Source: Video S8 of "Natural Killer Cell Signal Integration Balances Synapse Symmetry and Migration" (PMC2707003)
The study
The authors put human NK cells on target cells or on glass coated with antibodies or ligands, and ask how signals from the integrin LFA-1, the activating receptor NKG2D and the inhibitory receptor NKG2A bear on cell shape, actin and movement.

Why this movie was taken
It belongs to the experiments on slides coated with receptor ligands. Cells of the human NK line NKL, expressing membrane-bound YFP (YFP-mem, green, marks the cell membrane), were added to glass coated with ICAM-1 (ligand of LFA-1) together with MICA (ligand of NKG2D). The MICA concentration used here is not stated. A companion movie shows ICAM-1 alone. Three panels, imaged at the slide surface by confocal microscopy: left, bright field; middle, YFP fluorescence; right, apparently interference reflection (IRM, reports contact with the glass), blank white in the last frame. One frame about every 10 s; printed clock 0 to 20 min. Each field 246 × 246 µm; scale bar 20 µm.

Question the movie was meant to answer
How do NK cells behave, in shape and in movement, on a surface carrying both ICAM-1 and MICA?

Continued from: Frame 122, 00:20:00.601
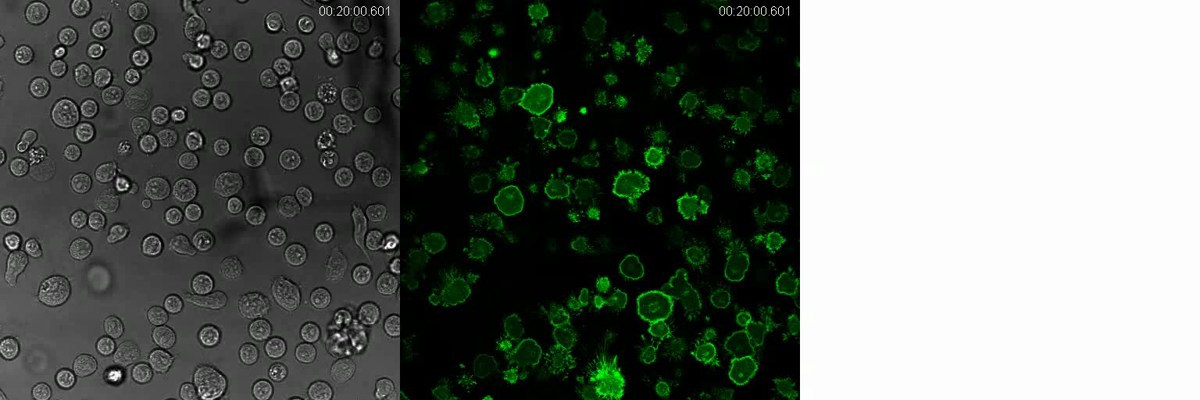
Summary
NKL cells bind ICAM-1 through LFA-1 and can bind MICA through NKG2D. In other work, both receptors signal to Vav1 and actin assembly [PMC7882700], which can drive either a single crawling front or outward spreading on all sides. At 0:00 most cells were round or only narrowly attached, though some were already polarised. By 1:10 several had broad YFP-mem footprints and elongated bodies, and one crawled steadily until about 2:20, then stalled. From about 4:10, arriving cells mostly spread in place: contacts grew within one to two minutes to roughly 15–28 µm, then plateaued, probably as membrane tension and contraction balanced actin push. Many had dark interference rims around mottled or paler centres, suggesting tight peripheral adhesion. From about 6:50, older contacts also notched, shrank into spikes or fragmented, while new arrivals replaced them. Polarised advances recurred: one dim cell moved its front until about 13:30, collapsed and rebuilt a front in roughly the opposite direction by 14:20–16:00, and another crawled about 28 µm from 17:20 to 19:40 before its contact halved. At 20:00 rounded, spread contacts stood among many small or ragged ones.

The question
On ICAM-1 plus MICA, many NKL cells stop and spread roughly symmetrically. Crawling occurs, mainly in early polarised cells and a few later ones, but lasts at most a few minutes, and some cells stay poorly spread. Comparison with the ICAM-1-alone companion shows a clear difference. After the first 5 min, tracked contacts here moved a median of about 0.8 µm per minute and 2% of one-minute intervals exceeded 6 µm; on ICAM-1 alone the values were about 6 µm and 49%. Contacts were also somewhat larger here (median about 170 against 140 µm²) and less elongated. In the first 5 min the two movies overlapped more (21% against 39% above 6 µm). MICA therefore probably converts a migrating population into a spread, arrested one, consistent with NKG2D overriding LFA-1-driven migration; a radially symmetric, stable contact is also described for activating NK synapses [PMC7882700]. This rests on one movie per surface, without receptor block, and crowding, uneven YFP-mem expression and the MICA dose also limit it.

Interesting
1. Early contacts here often polarised, whereas later arrivals mostly spread evenly, and the share of fast-moving contacts fell from 21% to 2%. On ICAM-1 alone it did not fall, so time on the stage alone does not explain the change. Cumulative NKG2D signalling, crowding or secreted factors could. Confidence: moderate for the difference, low for its cause. Test: track every landing at low and high density, add cells in two waves, and vary MICA.

2. Tight contact can be lost well before the edge withdraws. Around 12:00–14:40 one dim disc lost nearly all of its dark interference rim while YFP-mem still covered its footprint, which receded only later; the biggest disc did the same on one side by 9:20. The interference panel runs about 10 s ahead, too little to explain lags of a minute or more, and other contacts stayed dark. Confidence: moderate to high for lifting first. Test: synchronised TIRF and interference imaging, with a labelled LFA-1 activation reporter.

3. Retracting cells kept YFP-mem spikes and strands and often stayed in place. Contraction may pull against adhesions that fail to release, making arrest a dynamic balance. Confidence: high for the spikes, low for the mechanism. Test: inhibit myosin II, block LFA-1 or NKG2D after spreading, and measure traction forces.

